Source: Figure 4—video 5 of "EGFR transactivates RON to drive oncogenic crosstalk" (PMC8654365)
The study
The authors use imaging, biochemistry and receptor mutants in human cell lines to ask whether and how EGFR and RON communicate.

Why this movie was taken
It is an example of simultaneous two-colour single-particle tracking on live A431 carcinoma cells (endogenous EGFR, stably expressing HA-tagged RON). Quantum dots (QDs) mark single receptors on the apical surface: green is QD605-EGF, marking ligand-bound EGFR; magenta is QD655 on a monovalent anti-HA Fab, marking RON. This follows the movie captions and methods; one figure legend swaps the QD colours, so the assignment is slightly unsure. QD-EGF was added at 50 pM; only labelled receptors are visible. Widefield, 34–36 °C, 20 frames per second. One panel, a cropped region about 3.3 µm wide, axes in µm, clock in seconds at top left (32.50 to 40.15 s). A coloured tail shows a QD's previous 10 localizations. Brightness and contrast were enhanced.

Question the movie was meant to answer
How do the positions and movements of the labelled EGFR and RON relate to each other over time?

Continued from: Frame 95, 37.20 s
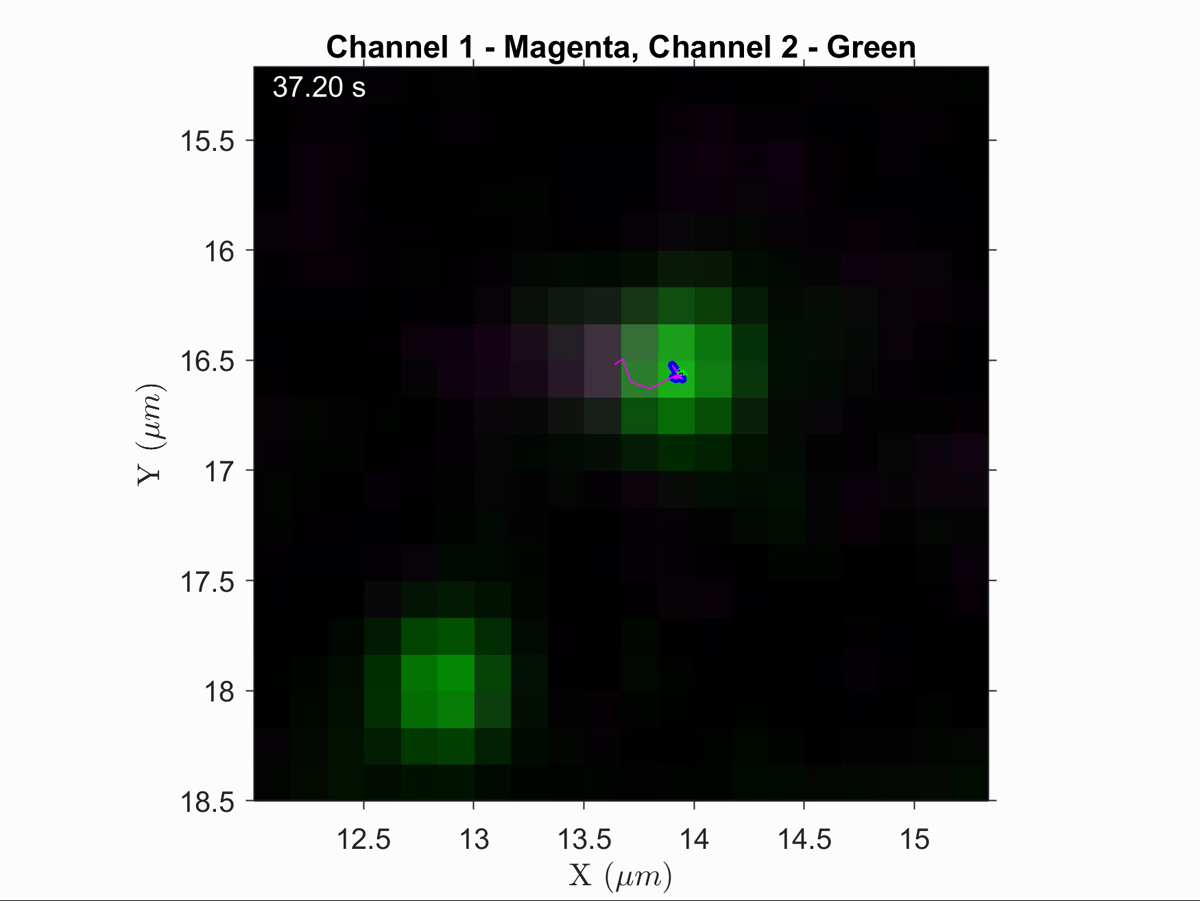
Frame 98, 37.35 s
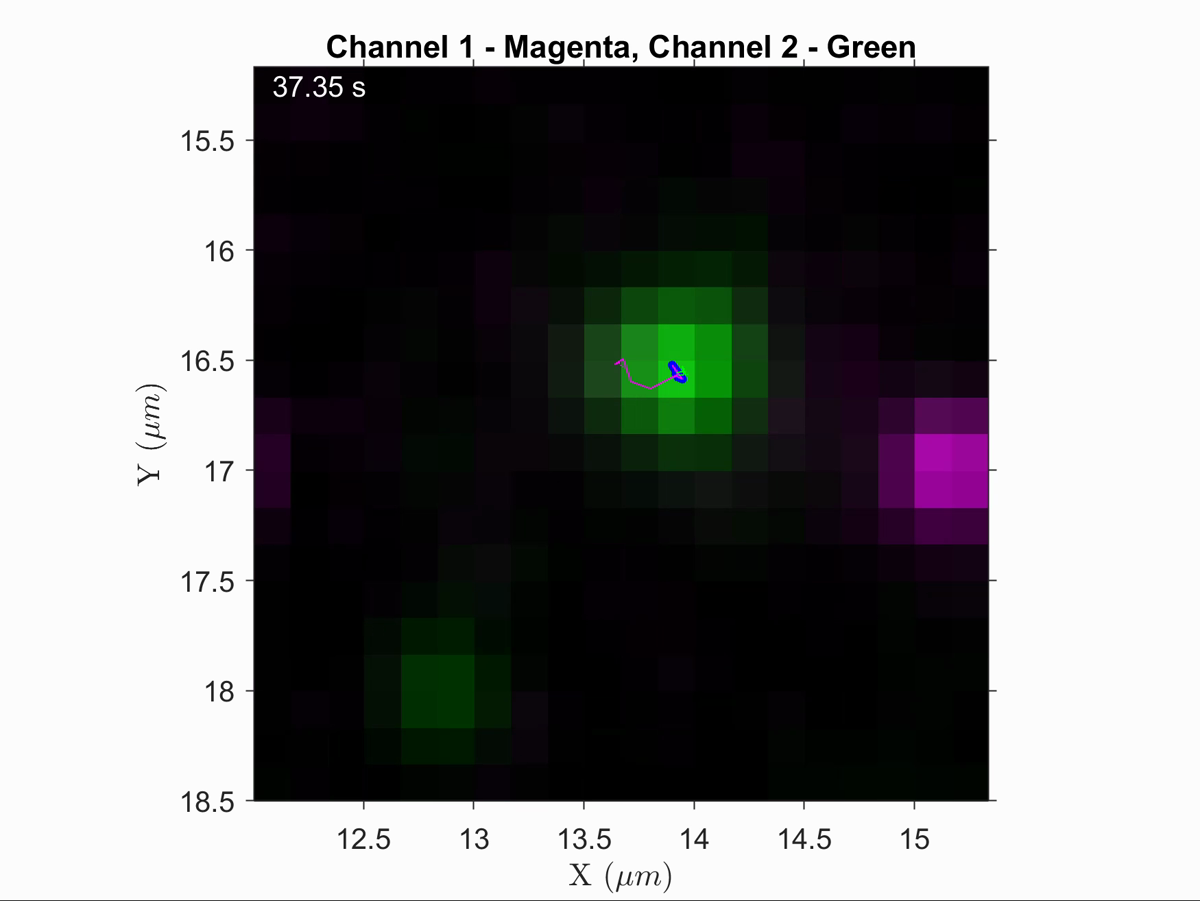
RON fades out of view beside the upper EGF-bound EGFR, so whether the separation lasts can't yet be told. At 37.25 s its weak signal still lies roughly 0.3 µm from EGFR, is fainter in the same place at 37.30 s, and is hardly detectable by 37.35 s, while its track gains no new steps. RON therefore paused close by before its QD went dark, which makes rapid diffusion less likely as the cause of the earlier smear. The cortical actin could still limit how far it wanders.

EGFR stays at its site, shifting by no more than about 0.03 µm. It shows no sign of following RON, so the two receptors are no longer moving, or being held, as one unit.

The neighbouring RON switches back on in its old place at 37.30 s, about 1.3 µm away, too far for it to be the departed receptor after at most 0.1 s. The lower EGFR dims in place again.

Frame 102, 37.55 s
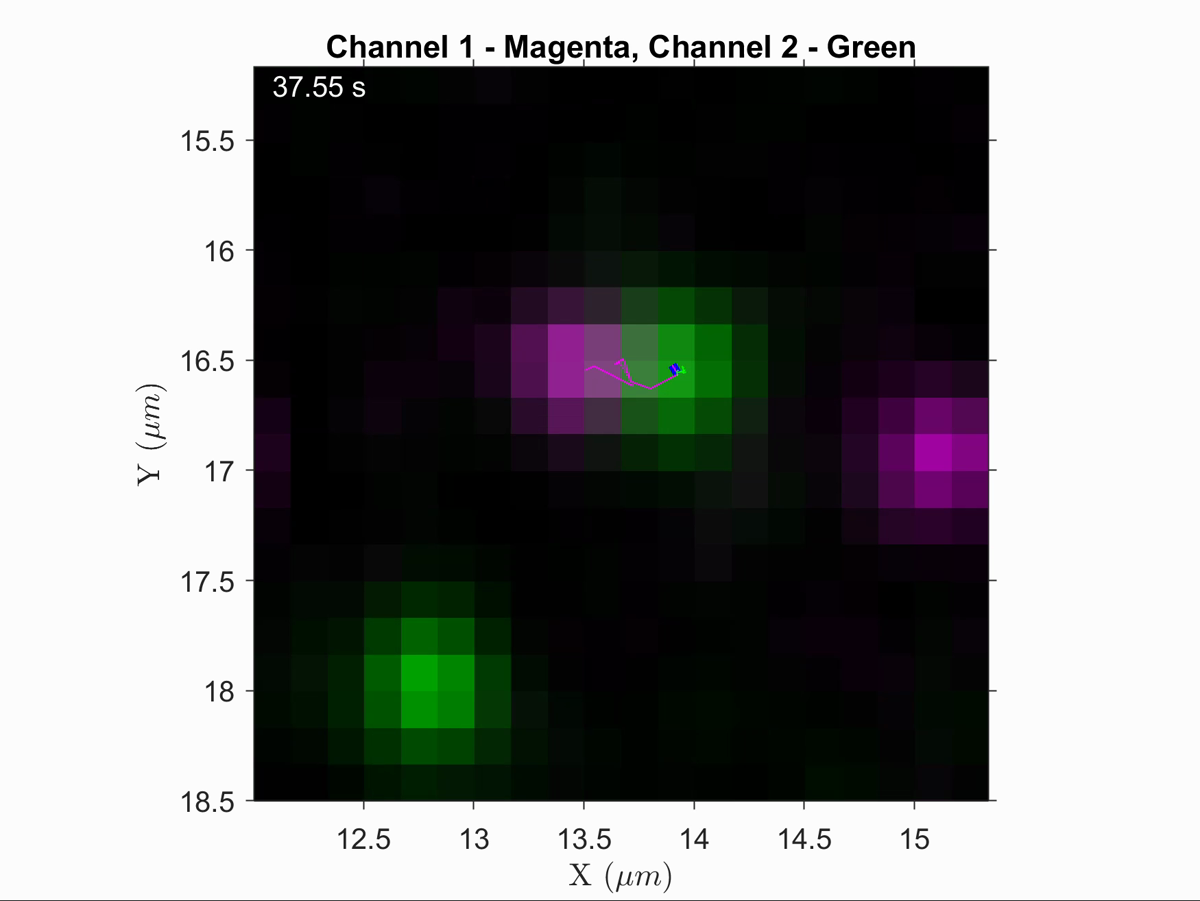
RON has not rejoined the upper EGF-bound EGFR; when its QD lights up again it lies farther away, so the separation is now better supported. RON is moderately visible at 37.40 s about 0.25 µm from EGFR, goes dark at 37.45 s, then returns brightly at 37.50 and 37.55 s, ending roughly 0.4 µm away. The track steps slightly back toward EGFR before going out again, which looks more like a local random walk than steady travel. RON is therefore probably diffusing slowly, perhaps hindered by cortical actin or other partners, and could still wander back.

EGFR keeps its site while RON moves, so nothing couples their movements now. The thick compact mark shrinks as RON's newer, separated positions enter the track, supporting the idea that it marks scored association. This gives a plausible dissociation, though escape from a shared zone remains possible.

The lower EGFR flickers in place, and the neighbouring RON stays well apart.

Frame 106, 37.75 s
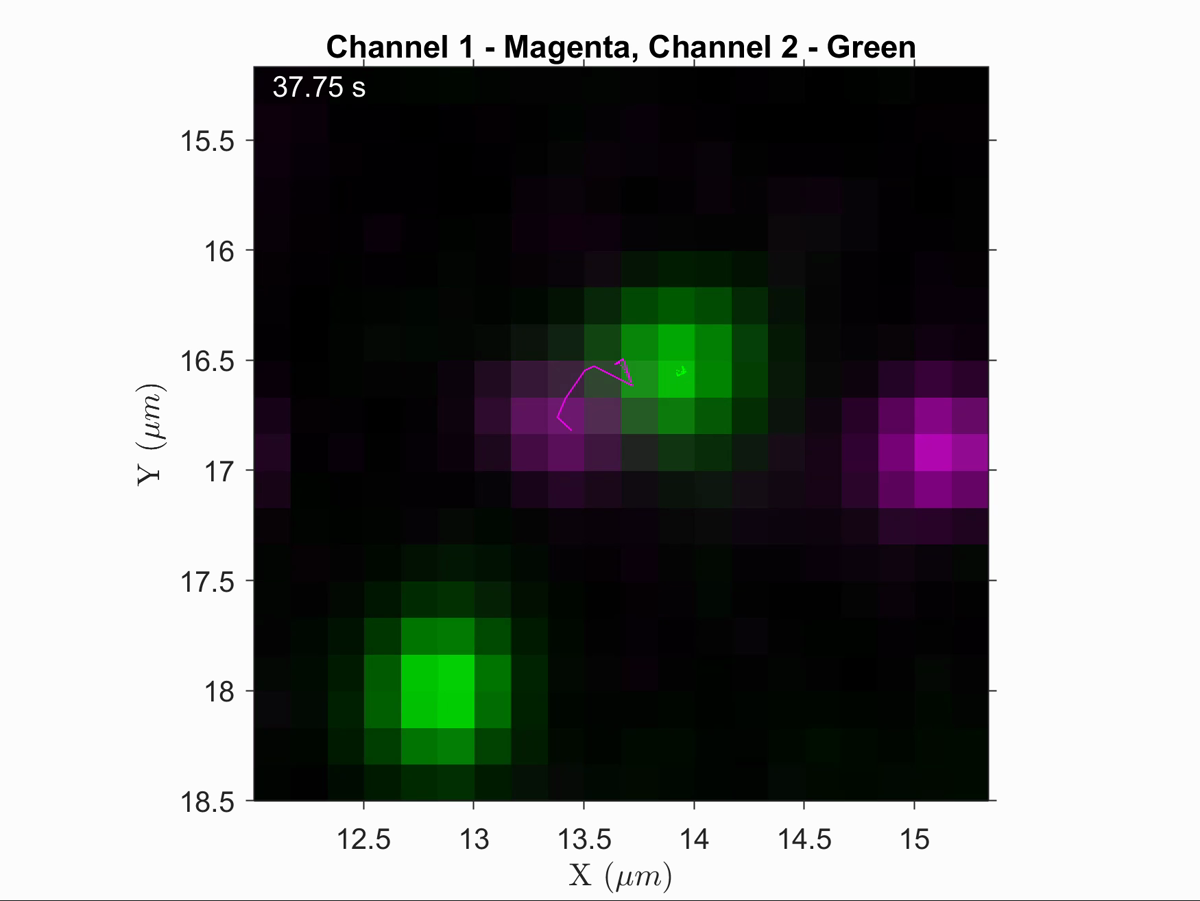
RON wanders farther from the upper EGF-bound EGFR, making a real separation more convincing. Its QD is nearly dark at 37.60 s, faint at 37.65 and 37.70 s and clearer at 37.75 s, when RON lies about 0.55–0.6 µm from EGFR. It is probably the same RON, since it reappears within 0.2 µm of where it was last seen. Its path turns sideways and then bends again in steps of roughly 0.1 µm, as expected of diffusion rather than directed transport.

The receptors now differ plainly in mobility: RON's recent track spans about 0.4 µm, while EGFR's own track, now readable, stays within about 0.05 µm. Loss of RON has therefore not freed EGFR, which probably remains held by unseen partners or the cortex. A shared zone that only RON escaped is still possible.

The thick mark has vanished as the earlier overlapping positions leave the track, so it very likely marked scored association. The lower EGFR and neighbouring RON hold their places.

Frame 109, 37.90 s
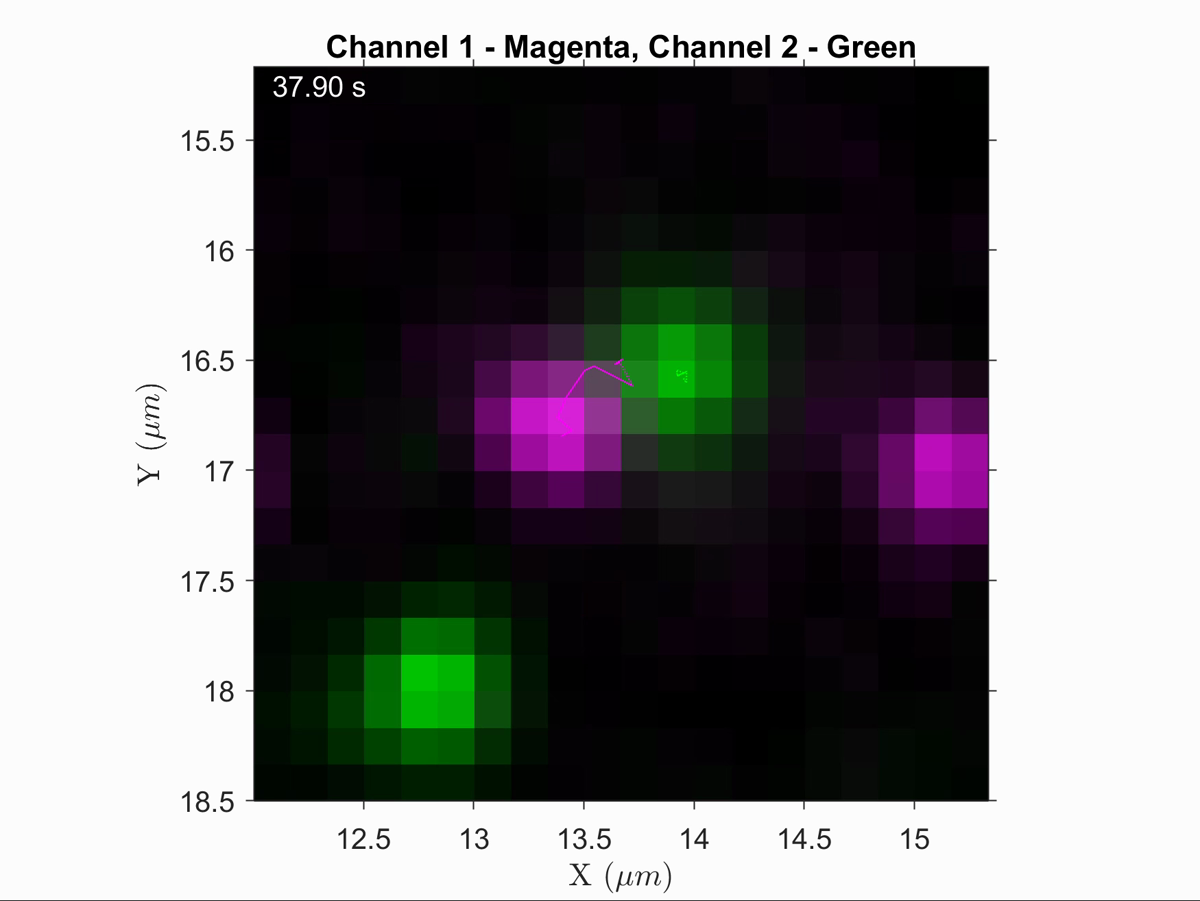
RON has paused about 0.6 µm from the upper EGF-bound EGFR, neither rejoining it nor moving farther away. Its QD returns to full brightness at 37.80 s and stays bright through 37.90 s, at the place where the faint signal had been. This makes it more certain that the earlier steps were RON's real path and not noise from a dim label.

Across these 0.15 s, RON shifts by less than about 0.1 µm, not far above localization error, whereas it had covered about 0.6 µm in the roughly 0.9 s since the two last coincided. Its steps since leaving suit a receptor diffusing slowly on its own at roughly 0.04 µm²/s, a rough figure from so short a track. The pause may be a brief hold by cortical actin or an unseen partner, but random diffusion also includes such short lulls.

EGFR's track stays within about 0.1 µm, so it is still held without this RON. The lower EGFR and the neighbouring RON stay in place.

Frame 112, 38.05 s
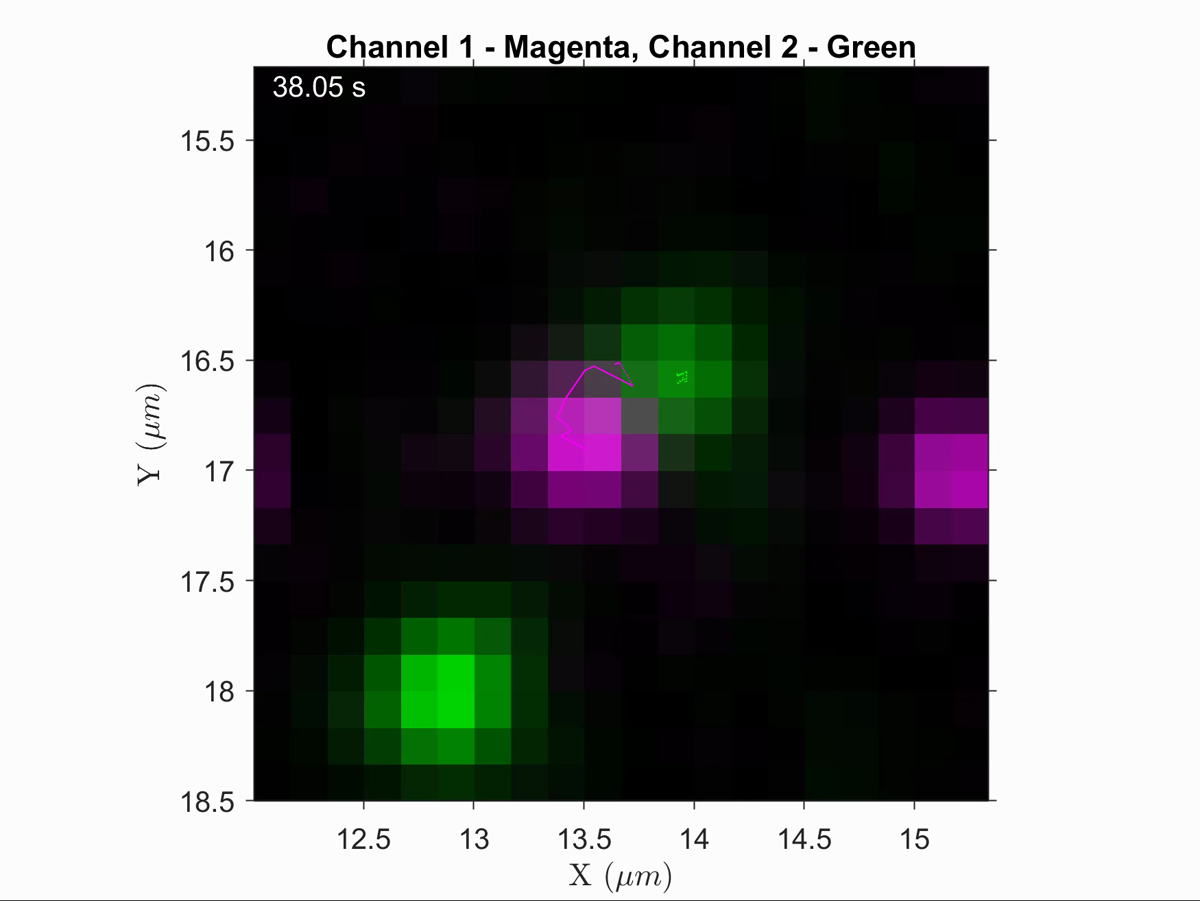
RON ends its pause and edges sideways and slightly back toward the upper EGF-bound EGFR, without rejoining it. Its QD stays bright as the receptor shifts by about 0.15 µm, in two steps between 37.90 and 38.00 s, and at 38.05 s it still lies roughly 0.5 µm from EGFR. The fringes of the two signals overlap, but this is optical blur, and the receptors remain far too distant for direct contact. RON's track now curls back on itself, as expected of random diffusion. The turn gives no evidence that EGFR is drawing RON back.

EGFR stays within about 0.1 µm while RON moves, and does not follow it, and the separation has now lasted about 0.9 s. EGFR dims over the last two frames without moving, probably from QD blinking rather than loss of the receptor from the membrane. The lower EGFR and the neighbouring RON show no clear displacement.

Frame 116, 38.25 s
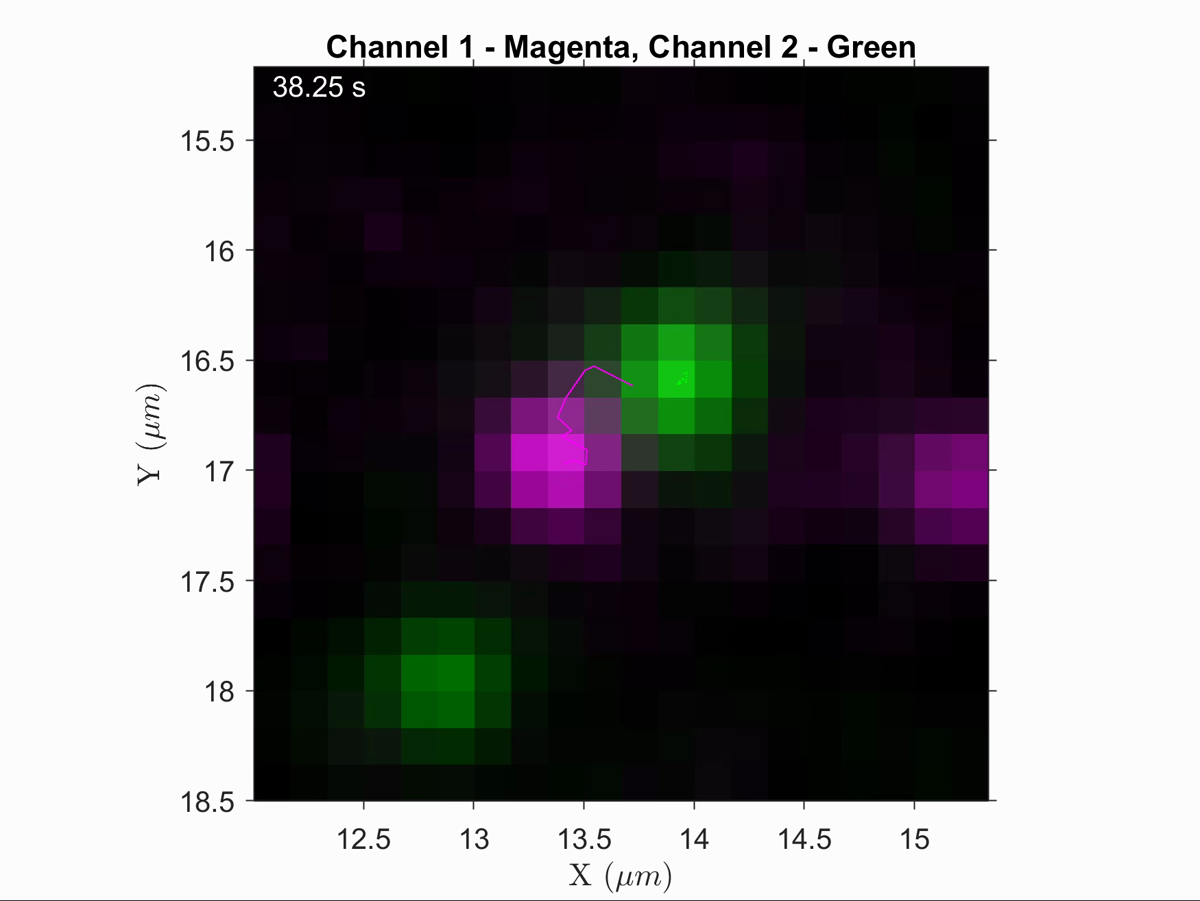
RON stays apart from the upper EGF-bound EGFR and drifts slightly farther away, undoing its small inward turn. It loops within roughly 0.1 µm through 38.15 s, then edges outward over the next two frames to end about 0.65 µm from EGFR. The separation has now lasted about 1.1 s. RON's QD stays bright throughout, so this recent path does not depend on guessing across dark gaps.

RON's net movement since about 37.75 s is only around 0.2 µm, less than in the first half-second or so after it left. A loose corral of cortical actin or a passing partner could be slowing it, but such a short stretch is also compatible with free diffusion.

EGFR remains within about 0.1 µm and brightens again in place, supporting QD blinking as the reason for its earlier dimming. Its confinement therefore continues without this RON. The lower EGFR dims sharply in the last frame without moving, probably another blink.

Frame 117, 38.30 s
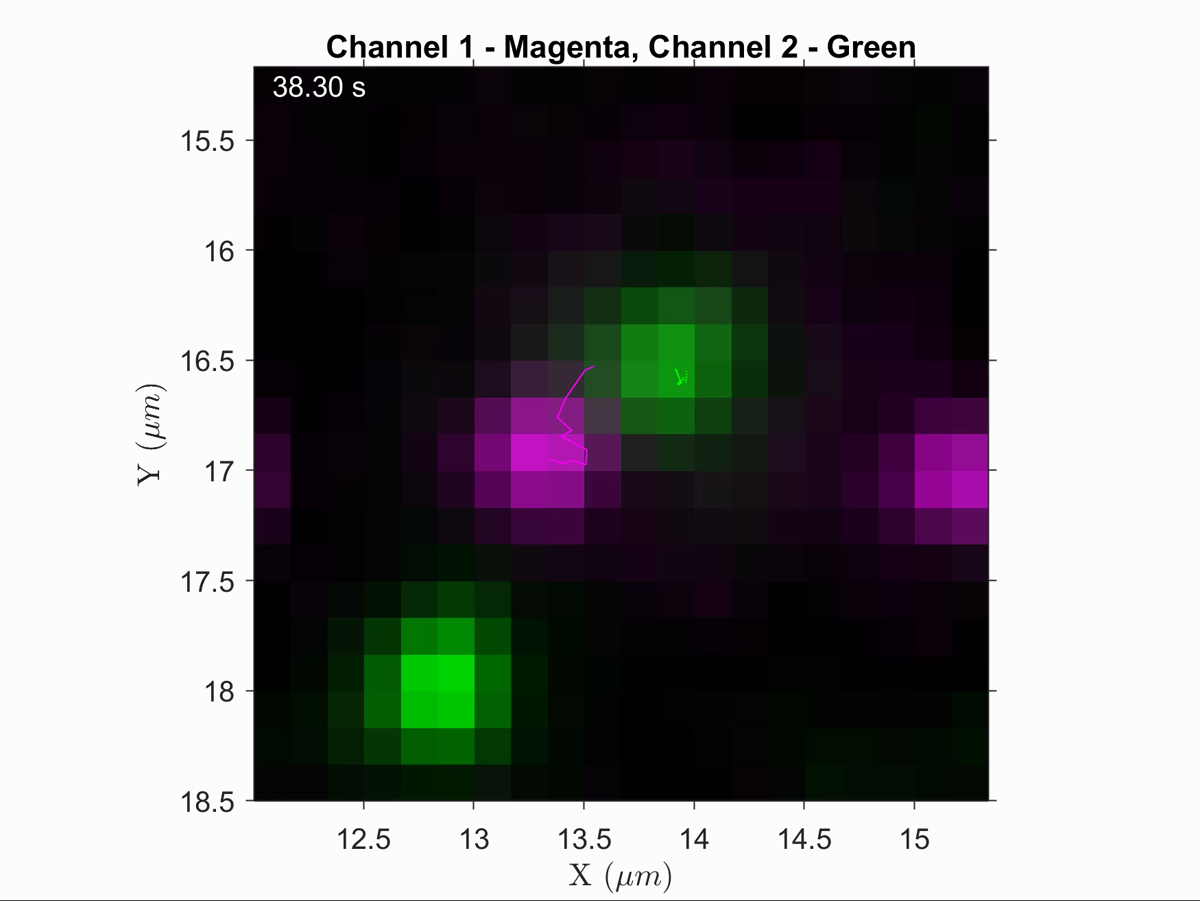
RON remains dissociated from the upper EGF-bound EGFR and inches outward again, reaching about 0.7 µm from it. RON's new step is only about 0.06 µm, not far above localization error, but it continues the direction of the previous two, so a slow outward drift is more likely than pure jitter. Three small steps are still too few to separate random diffusion from transport.

EGFR also makes a step of about 0.07 µm, mostly across the line joining it to RON, while its signal weakens somewhat. A dimmer QD is localized less precisely, so this is probably error or a small move within its confinement zone, not release. The two receptors show no sign of moving together.

The lower EGFR returns to full brightness in place within this single frame, confirming that its dimming at 38.25 s was a blink and that the receptor never left the membrane. The neighbouring RON brightens without approaching.

